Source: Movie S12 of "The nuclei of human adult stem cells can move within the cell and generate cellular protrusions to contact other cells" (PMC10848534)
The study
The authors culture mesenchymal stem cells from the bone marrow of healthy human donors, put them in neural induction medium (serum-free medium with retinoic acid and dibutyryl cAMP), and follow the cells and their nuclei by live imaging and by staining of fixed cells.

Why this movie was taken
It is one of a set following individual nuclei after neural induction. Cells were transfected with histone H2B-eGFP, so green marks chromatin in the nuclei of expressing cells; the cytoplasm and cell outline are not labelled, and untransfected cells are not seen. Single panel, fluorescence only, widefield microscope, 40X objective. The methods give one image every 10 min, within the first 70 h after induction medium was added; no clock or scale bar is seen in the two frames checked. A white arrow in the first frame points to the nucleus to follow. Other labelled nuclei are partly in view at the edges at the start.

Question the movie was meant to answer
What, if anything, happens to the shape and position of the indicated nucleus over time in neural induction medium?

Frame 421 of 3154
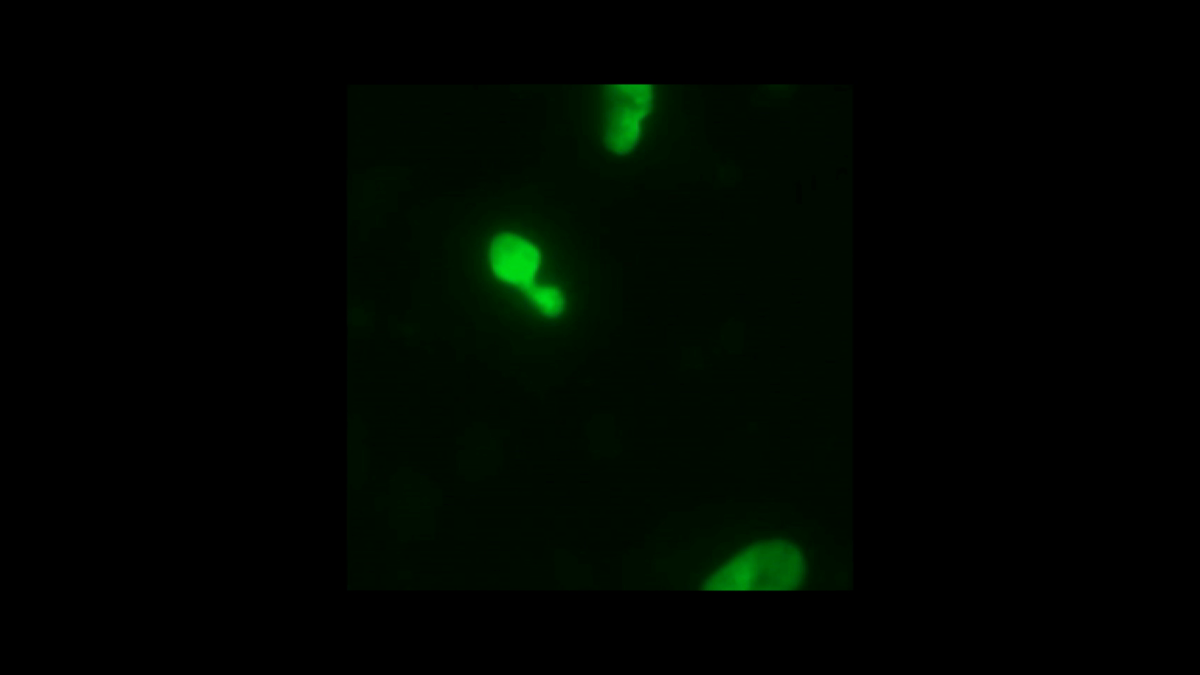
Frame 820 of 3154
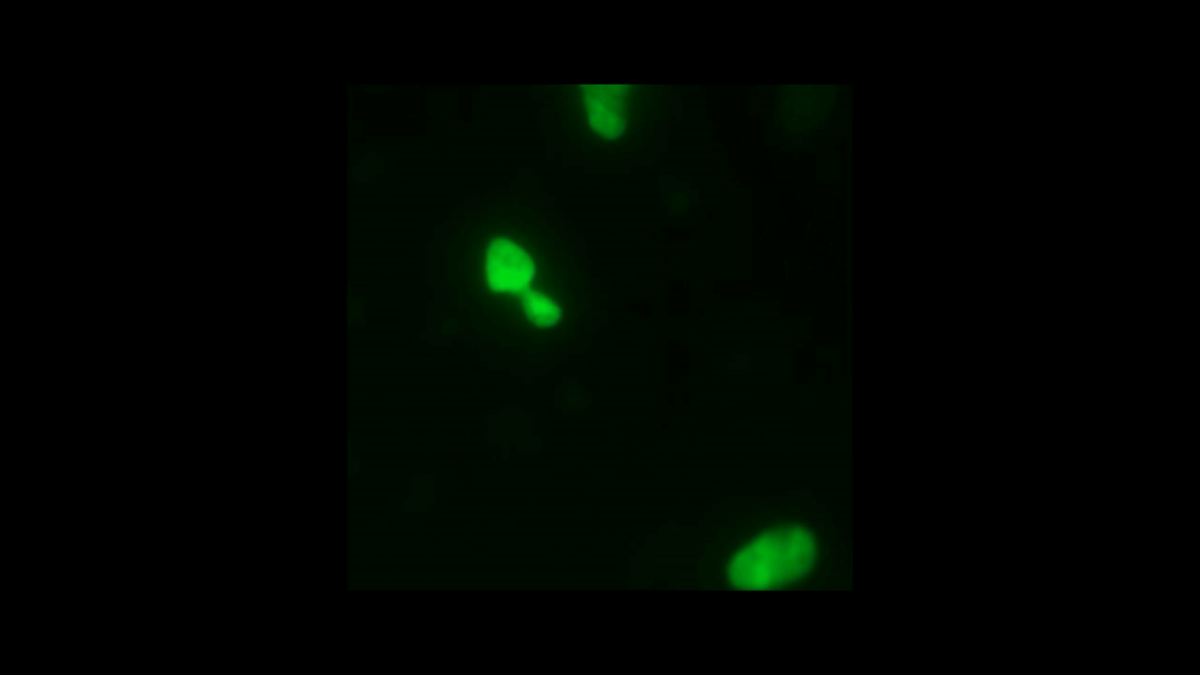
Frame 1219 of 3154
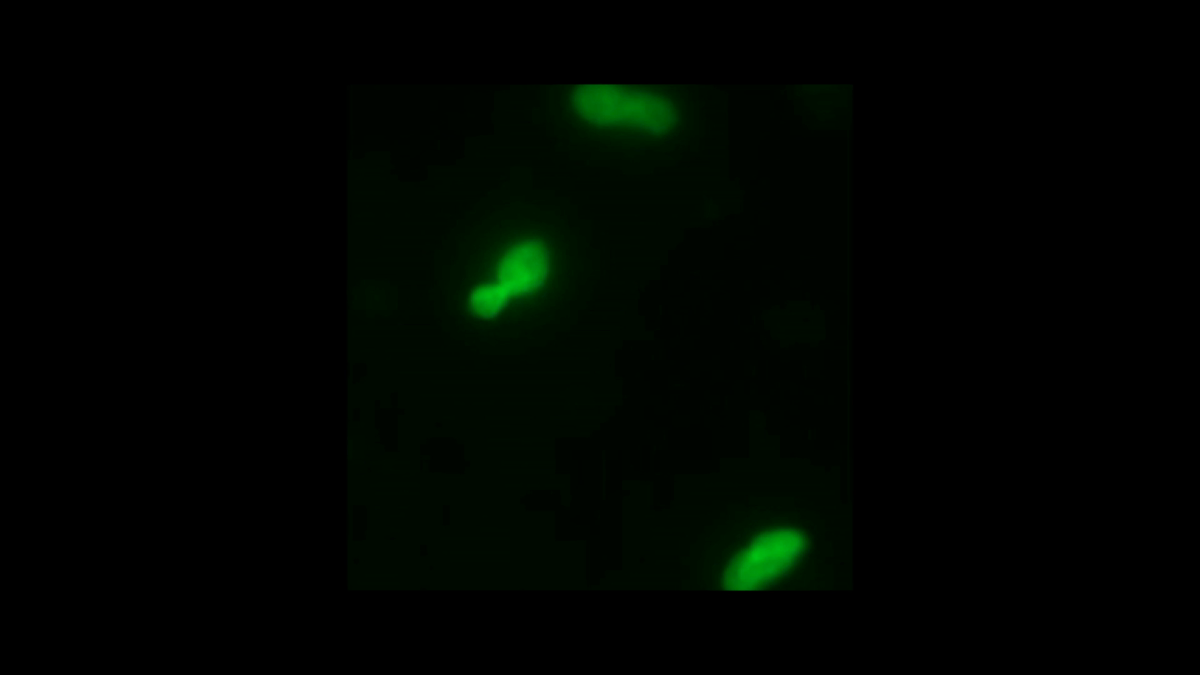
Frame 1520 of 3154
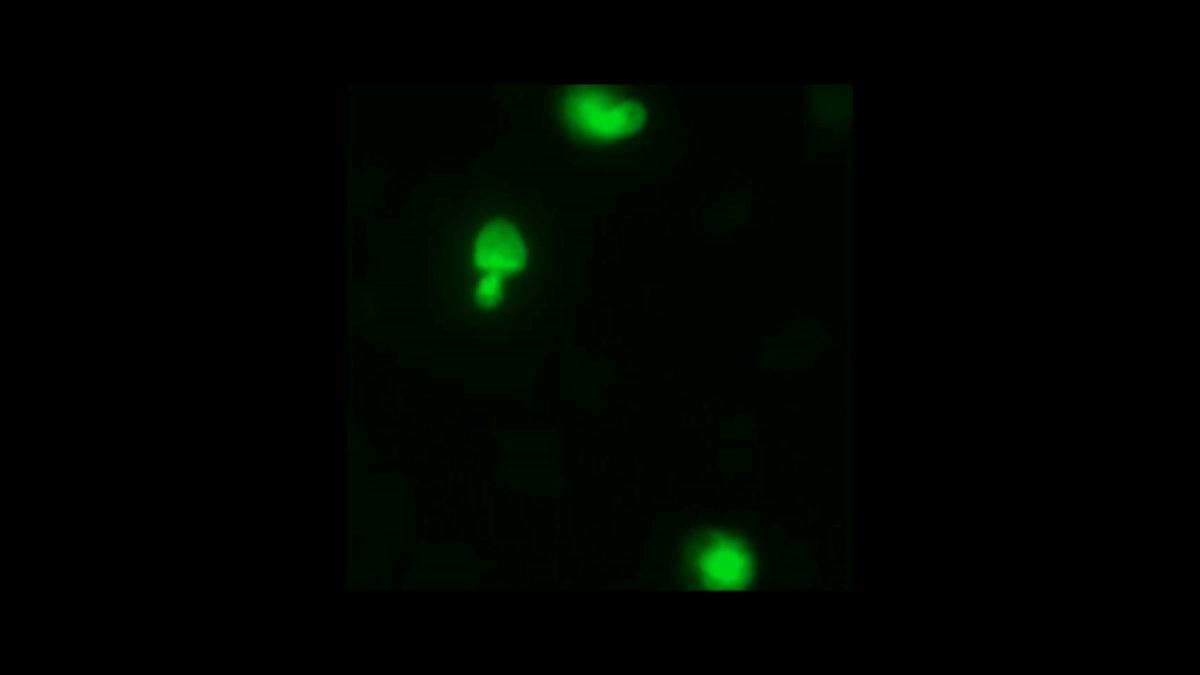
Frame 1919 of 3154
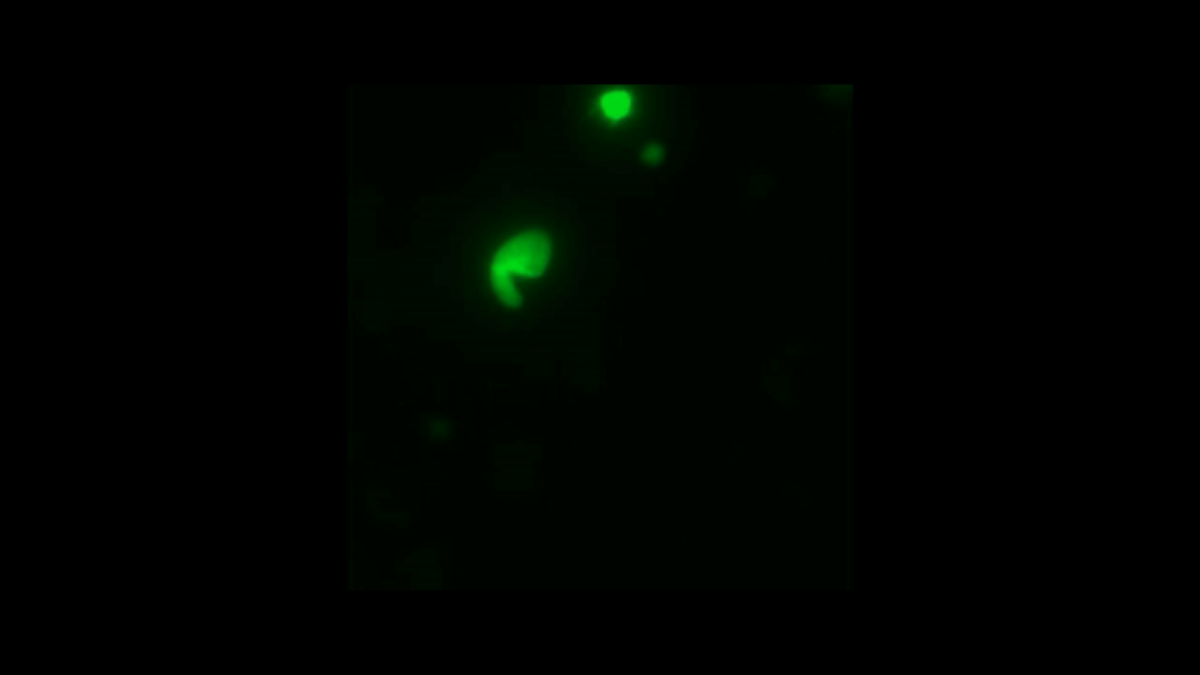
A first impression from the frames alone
The small lobe swings back and forth like a pendulum, always within the sector facing away from the rod's starting position. Seen: the small lobe points to one side (451-991), through the middle (1081), to the other side (1171-1441), near the middle (1520), back across (1711), then out again (2341-2431) and partly back (2780-3151). In all sampled frames it stays in the half of the cell away from where the rod began and never completes a turn. Established: dynein and actomyosin can rotate nuclei, often as whole bodies. Inference: a bounded, reversing swing suggests that the small lobe is tethered, for example to a centrosome or a cell process, or sits in a confined space, rather than rotating freely.

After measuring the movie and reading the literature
Nuclear tail swings while pointing into the cell
In one rounded stem cell the small lobe of a two-lobed nucleus slowly changes sides within about 120 degrees; in two sister cells whose outline can be seen, the tail points into the cell body, so ordinary cell geometry is the likeliest reason, though this could not be tested directly in this cell.

What could not be tested comes first: this movie shows chromatin in one cell and no cell outline, centrosome or cytoskeleton, so the cause of the swing is inferred from other cells.

The marked nucleus pinches into a large and a small lobe, and the small lobe does change sides. In 368 of 395 ten-minute images its direction could be measured. It points to lower right (+49 deg) for about 14 h, crosses to lower left (-50 deg) within 5 h, drifts back near the middle, and goes left again, always between -61 and +63 deg. The pass is continuous and other nuclei do not orbit with it, so it is not a stage or splice artefact.

Three parts of the first reading fail. There is one midline reversal in 66 h, not a pendulum, and some later movement is bending of the small lobe. The sector is described the wrong way round: the lobe points toward the starting position in 368 of 368 images. And the limited range is no evidence for a tether, since random walks of the same steps stay as narrow in 28-67% of runs.

Two sister cells show what may set the direction. In S10 the tail points at the cell centre with a median deviation of 13 deg (58 of 181 images usable; 15-19 deg with nucleus-free cytoplasm). In S5 the tail points within 45 deg of the centre of the nuclear path in 425 of 425 images while the nucleus goes all round the cell. So an edge-placed large lobe with an inward tail is seen in 2 of 2 cells tested, and S5 shows that tailed nuclei need not stay in one sector. Reversing swing recurs in only 1 of 4 further cells (S10/S11).

One test went partly against me. If the large lobe slid along the edge, it should move opposite to the tail. The sign is right in S12 (r -0.69), but the movement is about eight times smaller than in S11. This nucleus turns about its large lobe, or its cell axis turns. I therefore put ordinary geometry at about 0.6, a tether at 0.15 and whole-cell turning alone at 0.15.

The paper already shows the moving tail: Fig. S4A is this same nucleus, and the text asks whether tails stabilize it. Figs 5, 6 and S3 show similar nuclei with the outline. The lab's earlier paper reports lobe polarity in migrating cells. New here is only the measured inward alignment, in two cells.

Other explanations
1. Tether of the small lobe to a centrosome or cell process (about 0.15): for, long plateaus near +49 and -40 deg and pivoting about the large lobe; against, no bound beyond a random walk and a full turn in S5, though that is another cell. No centrosome marker: not excluded.
2. Whole-cell rotation or turning of the cell's long axis carrying the nucleus (overlaps with the best explanation; about 0.15 as sole cause): for, S10's cell axis turns with its nucleus and S12's large lobe barely moves; against, Fig. S3 shows repositioning in cells whose projections stay put, in other cells. Not testable in S12.
3. Unguided slow angular wandering (about 0.1): not rejected by the random-walk test; does not explain the inward alignment in S10 and S5.
4. Stage rotation or splice artefact (<0.02): neighbours do not orbit with it and the path is continuous.
5. Pinning by the neighbour: touches only after ~frame 2200, too late for the main swing.

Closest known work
Nearest: PMC10848534 (source, opened): same nucleus and tail movement shown, also in a tailed nucleus going round a cell; no angle or alignment measured. PMC9712539 (opened at matching passages): same lab and cell type; nuclei move round the cell and become lobed, and in migrating cells the largest lobe faces the front, so lobe polarity is already reported; no swing. PMC3972233 (opened at matching passages): reversing nuclear oscillation in glioma cells on lines; translation of unlobed nuclei. It cites Levy and Holzbaur 2008 on dynein-driven nuclear rotation (not opened). PMC12387757 and PMC10309577 (abstract only, not opened): nuclear rotation in epithelial cells; segmented neutrophil nuclei. Left as new: only the measured alignment of tail with cell interior, in 2 cells.

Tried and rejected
Regular oscillation: one midline reversal only. 'Away from start': opposite in 368 of 368 images. Bound beyond random walk: not shown. Bound as a general rule: contradicted by S5. Edge-sliding as the main cause of the S12 swing: right sign, but about eight times weaker than in S11. First tracking of S11/S14 gave no output and was rerun cropped and binned. Searches for swinging nuclear lobes gave no direct match.

